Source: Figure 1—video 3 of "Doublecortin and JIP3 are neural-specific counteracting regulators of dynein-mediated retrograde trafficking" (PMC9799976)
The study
The authors ask whether doublecortin (DCX), a neuronal microtubule-binding protein mutated in lissencephaly, affects transport by the microtubule motor dynein. They compare cultured mouse cortical neurons with and without DCX, and also study purified motor proteins.

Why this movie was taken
It is the wild-type example for a cargo, the neurotrophin receptor TrkB; a companion movie shows a Dcx-/y neuron. Cortical neurons from newborn mice were transfected with TrkB-RFP on day 6 in culture and filmed live on day 8 at 37°C on an inverted epifluorescence microscope. Single greyscale panel; bright signal is TrkB-RFP, and bright spots are scored as vesicles. The analysis used the proximal axon (about 100 µm from the cell body). The methods give one image every 3 s, and TrkB runs were measured over 180 s; the file has about 60 distinct frames, many apparently duplicated. No clock or scale bar is visible, and the frames do not mark which end faces the cell body.

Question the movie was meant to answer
How do TrkB vesicles behave in the axon of a wild-type neuron: do they move, which way, how far and how fast?

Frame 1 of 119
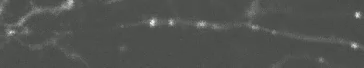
This axon sends TrkB, the BDNF receptor, along its microtubules in membrane vesicles. From other work, axonal microtubules point their plus ends away from the cell body, so kinesins carry new receptor outward while dynein brings endocytosed receptor, often still signalling, back toward the soma. Both motors can sit on the same vesicle, which may run, pause or reverse. DCX binds the same microtubule lattice and could change how well dynein works on it; this wild-type neuron, with DCX present, provides the baseline.

At the start, TrkB-RFP is concentrated in about half a dozen unevenly spaced spots along one thin axon, over a fainter continuous signal that is probably receptor in the plasma membrane plus carriers too small or dim to resolve. The brightest spots may be large endosomes or several vesicles lying closer together than the microscope can separate, and the elongated patch in mid-axon looks like such a group. Another spot sits where a second process meets or crosses the axon. Neighbouring neurites also carry TrkB, so spots there belong to other paths.

A single frame cannot tell parked vesicles from moving ones, and because the soma's side is unmarked, later motion cannot by itself be assigned to dynein or kinesin.

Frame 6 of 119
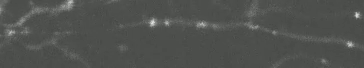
Motors are now carrying at least two TrkB vesicles along this axon, both in the same direction, while most of the receptor-bearing compartments stay parked. The vesicle beside the brightest spot creeps steadily toward it, narrowing the gap. The one at the far end of the axon advances the same way, slowly at first and then with a larger last step. The brightest spot and the mid-axon group hold their places, so neither drift of the field nor movement of the whole axon explains this.

Each vesicle covers only about half a spot's width in roughly 9 s, assuming 3 s per distinct image. Such slow, uneven progress probably means short motor runs broken by pauses, or opposing motors pulling on one cargo. The shared direction fits one motor class driving both, since axonal microtubules are uniformly oriented, but dynein or kinesin remains undecided. The parked spots may be tethered, or held by balanced or inactive motors.

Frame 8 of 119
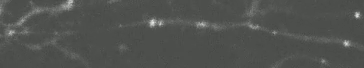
The vesicle nearing the brightest spot has switched from creeping to a faster run, covering most of a spot's width in about 3 s (if one distinct image separates these frames) and nearly halving the gap. Its motors probably now pull with little opposition, or it has left a pause; an increase this abrupt fits a change in motor engagement better than diffusion, which has no preferred direction. The vesicle at the far end of the axon also keeps going the same way, by about half a spot's width, so the two cargoes move at different rates on what are probably similarly oriented microtubules.

The brightest compartment and the mid-axon group remain parked. The approaching vesicle is still resolved as a separate spot, so there is no evidence of fusion or docking; it may stop there or slip past on another microtubule. Dynein or kinesin is still undecided.

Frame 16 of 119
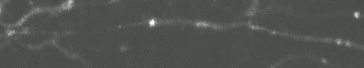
Two motor-driven encounters change how TrkB cargo is arranged in this axon over roughly 12 s. The small vesicle slows as it nears the brightest compartment, closes the remaining gap in steps and finally merges with it into one brighter, more compact spot. The added signal means that both receptor pools now lie within the microscope's resolution. That could be fusion, docking or the vesicle passing on a neighbouring microtubule; it has not emerged on the other side so far.

At the far end, the bright spot resolves into two dimmer ones: one moves in the same direction, taking a large step and then slowing, while the other stays behind. The spot I treated as a single vesicle was therefore at least two overlapping carriers by the previous frame, or one that has since divided. A motile carrier leaving a parked one seems the simpler explanation.

A much dimmer carrier has also left the junction with the second process and is running toward the mid-axon group, at about half its own width or more per image. All three movers keep one direction without reversing, which still fits one dominant motor class, while the mid-axon group stays parked.

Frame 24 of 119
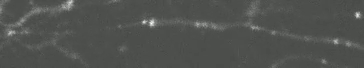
A TrkB carrier has left the brightest compartment on the side opposite the earlier vesicle's approach, so the encounter looks more like passing than lasting fusion. Over about 12 s, the compact spot bulges, becomes two-lobed and then separates. The larger compartment returns to its brightness before the overlap, and the emerging carrier is about as bright as the one that went in, so little receptor changed hands. The simplest reading is that the same vesicle's motors carried it past on a neighbouring microtubule. Brief docking, or departure of a different carrier of similar size, remains possible because identity is lost while the signals overlap.

The emerging carrier advances in small, fairly regular steps, suggesting that its motors stay engaged despite the crowded passage. The far-end mover instead makes one larger step away from its parked neighbour and then stalls. The dim carrier from the junction runs up to the trailing side of the mid-axon group and is lost in its signal, so the group gains cargo as well as holding it.

These movements share the earlier direction. A fainter patch between the brightest compartment and the mid-axon group seems to drift the opposite way, close to the detection limit, so the other motor class may also be at work.

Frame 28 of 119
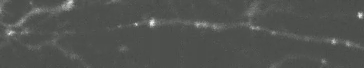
The TrkB carrier that passed the brightest compartment now breaks clear and speeds up, taking a small step and then one several times larger, more than its own width, in about 3 s. The larger compartment neither follows nor visibly stretches toward it, so the two are separate carriers by now and no tether is visible between them. The carrier's motors were probably slowed by crowding or a lingering contact and then released into a less opposed run, although a random pause ending would look the same.

The far-end mover resumes short steps in the same direction while its neighbour stays put, so its earlier stall was a pause. Within the mid-axon group, one dim part seems to shift the same way, hinting that a carrier there is mobile.

A bright spot away from this axon shifts the opposite way by about half its width. No neurite is resolved around it and it has already wandered slightly in the other direction, so this looks like local wobble and says nothing about which motor drives the traffic here.

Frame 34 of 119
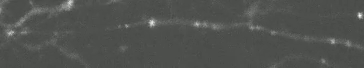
Motors now carry the TrkB vesicle that cleared the brightest compartment at a nearly constant pace. It takes three almost equal steps, each a little less than its own width, over roughly 9 s, without pausing or reversing. That is slower than its burst on breaking clear, but far more regular than its earlier creep. Sustained motion like this suggests a motor team staying engaged on the microtubule with little opposition, although pauses shorter than 3 s would be missed. The large compartment stays put, so the widening gap is the vesicle's own travel. The vesicle is closing on a dim, stationary TrkB spot ahead, which could be a second encounter.

The far-end mover has mostly paused again, with at most a slight final shift in the shared direction. In the mid-axon group, signal gathers into a distinct spot at the edge facing that direction. This strengthens the hint of a mobile carrier inside, but none has left. Dynein or kinesin remains undecided.

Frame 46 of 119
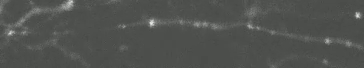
A third TrkB carrier now appears to have left the mid-axon group, as the earlier hint of a mobile vesicle inside suggested. The group's leading edge stretches, then a faint spot stands apart and heads toward the brightest compartment, with a large first displacement and shorter ones after. It is dim, so its identity is less secure, but most of the group stays behind, consistent with one vesicle's motors engaging within a parked cluster.

The vesicle that had been moving steadily stalls just short of the stationary spot ahead for most of these roughly 18 s, then makes a small final advance that leaves the two barely resolved. Its smooth run was therefore one phase of stop-and-go transport. Crowding or tethering could cause the stall, but so could motor detachment.

The far-end mover creeps with slight back-and-forth jitter, then makes a larger step while its neighbour stays put. All three net movements share one direction, strengthening the case for a dominant motor class, still unidentified.

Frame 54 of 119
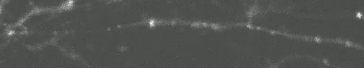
The travelling TrkB vesicle reaches the dim parked spot, overlaps it for one image, and a carrier then emerges beyond it at about the same pace while the parked spot holds its place. This repeats the outcome at the brightest compartment and strengthens the passing interpretation: the motors probably take the cargo along a free track or around the obstacle. Brief contact or a swap of carriers cannot be excluded, since both signals are dim afterward. The emerged vesicle's steps then shorten, so it is slowing again.

The far-end mover creeps for about 9 s, then jumps roughly its own width in 3 s while its neighbour stays put. With no visible obstacle beside it, this release looks more like a change in motor engagement, or the loss of a tether, than crowding.

The faint third carrier also drifts onward toward the brightest compartment, supporting its departure from the mid-axon group. All three still share one direction, with the responsible motor unidentified.

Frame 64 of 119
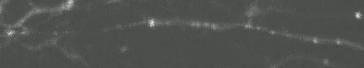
The TrkB compartment that stayed behind at the far end of the axon has now set off too, so its long stop, about 70 s since it was first resolved, was a reversible pause and not permanent anchoring. It holds still for one image, edges forward, takes its largest step of about half its own width or slightly more, and then continues at a slightly slower pace without reversing. This gradual start probably reflects motors engaging or being activated on a resting carrier, or a tether giving way.

Its former companion makes a small advance and then stalls, so the gap between them narrows by about a quarter. Carriers in the same stretch of axon can therefore switch between rest and motion independently, which argues for control at each vesicle over an axon-wide signal.

The leading vesicle has nearly stopped and is fading, while the faint third carrier creeps toward the brightest compartment, which remains parked. The newly moving carrier shares the common direction, but the motor remains unidentified.

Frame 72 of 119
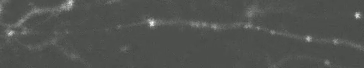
The faint third TrkB carrier speeds up and reaches the brightest compartment, ending a crossing from the mid-axon group of about 45 s. After its creep it takes successive steps of roughly its own width and merges with the compartment's near side by the end of the interval. This repeats the first vesicle's approach, though that one slowed beforehand and this one does not, so slowing is not an obligatory part of contact.

The far-end mover leaves its stall and runs again in alternating shorter and longer steps, with no reversal. That fits motors that stay engaged against variable load, or runs broken by pauses too short to resolve here. Its former companion almost stops, then picks up at the end, so the gap that was closing widens again, strengthening the case for control at each carrier. The mover also brightens, probably by coming into better focus, since no other bright spot is seen joining it. The leading vesicle has stalled and is almost lost from view; rising out of focus or bleaching could explain this as well as receptor loss.

Faint signal now appears to move against the common direction in two places: behind the companion, and from the mid-axon group toward the junction, where a dim spot settles. Both are near the detection limit, but they suggest that traffic here is not strictly one-way. The brightest compartment stays parked.

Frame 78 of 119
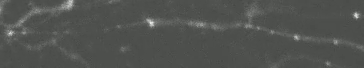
Motors keep the far-end TrkB carrier running through this interval, but they do not hold a constant speed. Over roughly 9 s its middle step is much the longest and its last the shortest, always in the shared direction. The acceleration and slowing within one unbroken run suggest changing load, or changing numbers of engaged motors. It slows before reaching the dim parked spot ahead, so physical contact is probably not the cause. Its former companion has stopped again, widening the gap by nearly half.

The brightest compartment becomes two-lobed on the side facing the direction of travel, within about 6 s of the third carrier's arrival on the other side, and stays that way. The timing and the likeness to the first vesicle's passage suggest that the third carrier is working past, though nothing has separated and its identity is lost in the overlap.

Within the mid-axon group, a separate rear spot now advances in the common direction and begins to run into the one ahead of it. The group is therefore several carriers that can move on their own. The leading vesicle remains faintly visible at its stall, which favours a focus change over receptor loss. The motor is still unidentified.

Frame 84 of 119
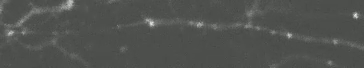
Two TrkB carriers in the mid-axon group come together: the rear spot finishes closing on the one ahead, and they overlap as a single compact, brighter spot that then holds its place. A better focus is not needed to explain the brightening, because the rear spot's former position empties as the merged spot forms. Whether the two membranes have fused or merely lie side by side cannot be seen.

The motors on the far-end carrier slow almost to a creep and then recover within the same one-way run. Over roughly 9 s its steps lengthen about threefold, and it closes about a third of its distance to the dim parked spot ahead. Speeding up as it approaches supports the earlier view that contact with that spot did not cause the slowdown. Changing motor engagement, or a brief opposing pull, is more likely. Its former companion only jitters in place, so the two still behave independently.

The brightest compartment stays two-lobed without separating. If the new lobe is the third carrier, it has stalled against the far side instead of running on as the first vesicle did. The leading vesicle is very faint and drops from view. Dynein or kinesin is still undecided.

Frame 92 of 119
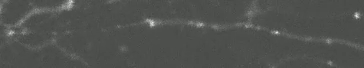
The motors on the far-end TrkB carrier now bring it up against the dim parked spot, and this time it slows close to the obstacle. Over about 12 s it takes two steps of about its own width, then two about half as long, without reversing. By the end the two signals partly overlap, with the parked one still visible as a lobe on the leading side. Crowding or early contact could explain the slowing, as in the first vesicle's approach to the brightest compartment. But this carrier has also slowed in open axon, so motor fluctuation remains possible. Passing, docking and fusion are all still open.

Its former companion leaves its pause, with steps lengthening to more than its own width in total in the shared direction. That gradual restart resembles its first departure and fits progressive motor engagement or a yielding tether.

The merged mid-axon spot holds its place and stretches slightly in the last images, as two overlapping but unfused carriers might; the change is too small to call a separation. The brightest compartment keeps its second lobe, so whatever arrived there is resting and not running on. The motor is still unidentified.

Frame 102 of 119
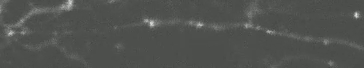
The far-end TrkB carrier has apparently worked its way through the parked spot without being captured, the third encounter to look like passing. The two signals fuse into one compact, brighter spot. It creeps for about 9 s, in steps far shorter than the carrier's earlier ones, then stretches as its leading side pulls ahead. At the end it is two-lobed and dimmer, with the trailing lobe close to where the parked spot sat. The slow crossing followed by a faster exit fits crowding or transient contact resisting the motors, then yielding. The lobes have not separated, so exchange of receptor or carriers is still possible.

Far ahead, beyond the brightest compartment, the dim spot that the first vesicle passed now sets off itself, after about two minutes parked. It advances by nearly its own width in roughly 9 s. Being passed evidently left it able to move, so it was a resting carrier and not a fixed landmark; parked spots in this axon form a reserve that motors can still engage.

The far-end mover's former companion slows to a creep. The smaller lobe of the brightest compartment edges slightly away from the larger one, as a slow carrier would. All these shifts share the common direction, with the motor still unidentified.

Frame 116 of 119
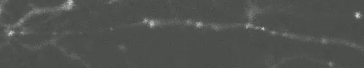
The far-end TrkB carrier breaks clear of the parked spot, leaving it in place and about as bright as before the encounter. This completes the third encounter resolved by separation and further favours passing over stable fusion, though exchange of a little receptor cannot be excluded. After a step of roughly its own width and one about half as long, over roughly 6 s, the carrier stalls in the next stretch for the remaining interval, just short of a dim spot near the junction with the second process. Crowding at that site is possible, but carriers here also stall without visible obstacles, so motor detachment or balanced opposing motors fit too.

Its former companion barely creeps. The smaller lobe beside the brightest compartment moves out a little further but does not break away, so it is probably a slow carrier. The mid-axon group's leading edge and the formerly parked dim spot beyond the brightest compartment edge onward in the shared direction. Every carrier bright enough to track moves stop-and-go in that one direction, but whether dynein or kinesin drives it remains unknown without the soma's position.

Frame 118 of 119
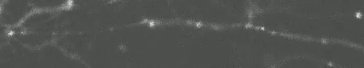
The TrkB carriers in this axon make no resolvable advance over this last step of about 3 s. The far-end carrier stays stalled just short of the spot near the junction with the second process, and its former companion also holds its place. The brightest compartment with its smaller neighbour and the mid-axon group remain parked as well. Slight changes in spot shape and brightness are no larger than the flicker between images.

A stop this short says little about cause: idle or detached motors, balanced opposing motors, and tethering would all look the same. Earlier carriers resumed after longer pauses, so this stall is not evidence of permanent capture, and the movie ends before its length is known. The carrier also remains resolved from the spot ahead, so it has not begun another encounter. The trackable traffic is left as stop-and-go with one shared net direction, and dynein or kinesin still cannot be assigned without knowing where the soma lies.

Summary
This axon carries TrkB receptor in membrane vesicles pulled along microtubules, and neighbouring carriers switch between rest and motion independently. Times assume 3 s per distinct image. The brightest compartment stayed parked throughout. The mid-axon group held most of its signal but was a set of separate carriers: it took in a dim one from the junction at about 35 s, released a faint one at about 60 s, and had two of its own run together at about 120 s.

One vesicle reached the brightest compartment by about 20 s, apparently emerged beyond it by 35 s, ran steadily, then stalled. It apparently passed a second parked spot by about 75 s and then faded, possibly out of focus. That second spot set off itself at about 147 s. The faint carrier from the mid-axon group reached the brightest compartment at about 105 s; a lobe then appeared on the far side and crept but never broke away.

The far-end spot resolved into two carriers by about 15 s. One moved in bursts and pauses, ran up against another parked spot at about 135 s, emerged by about 156 s and ended stalled near the junction. Its companion rested for about 70 s, set off at about 87 s and crept along with pauses.

All carriers bright enough to track moved net in one direction. Faint signal in three places seemed to move the other way. Unequal steps and pauses suggest changing motor engagement, load or tethering, which this movie cannot separate.

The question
This movie answers the question partly. TrkB vesicles in this wild-type axon do move, in stop-and-go runs mainly toward one end, while many stay parked; no tracked carrier showed a clear sustained reversal (frames 1, 24, 54, 84 and 118). Strict one-way traffic is not shown, because faint opposite movement was detected near the noise limit (frames 12–28 and 56–80). The far-end carrier covered somewhat over a third of the visible axon in about 175 s, and the first vesicle about a quarter in 80 s. Individual 3 s steps ranged from nearly nothing to more than a spot's width (frames 24–34 and 72–92). Without a scale, absolute distance and speed are unavailable. Without the soma's position, dynein and kinesin cannot be assigned. One axon, with no mutant shown, cannot reveal what DCX does.

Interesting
1. Moving carriers met parked TrkB compartments and emerged beyond three times; a fourth encounter, of the faint carrier with the brightest compartment, left only a lingering lobe. After the first, the brightest compartment returned to its earlier brightness and the carrier came out about as bright as it went in. Motors may switch tracks or squeeze past, sometimes after a delay. I am confident of the emergence and fairly confident that little receptor was exchanged, less so of identity. Photoactivating single carriers, with faster two-colour or super-resolution imaging, would test passing against exchange.

2. Two carriers first seen as one far-end spot started at different times and kept different paces, and a spot parked for about two minutes later set off. This suggests control on each vesicle, through motor number, adaptors or tethers, over an axon-wide signal, and that parked spots are a resting pool. Confidence is moderate, with few carriers. Co-imaging dynein, kinesin and their adaptors during departures would test it.

3. The mid-axon group received, released and merged carriers while most of its signal stayed. Such clusters could be sorting endosomes or simply crowded waiting places. Confidence is moderate that carriers came and went, low on what the cluster is. Labelling endosome markers such as Rab5, Rab7 and Rab11, and pulsing with fluorescent BDNF, would show its identity and whether it releases endocytosed receptor.

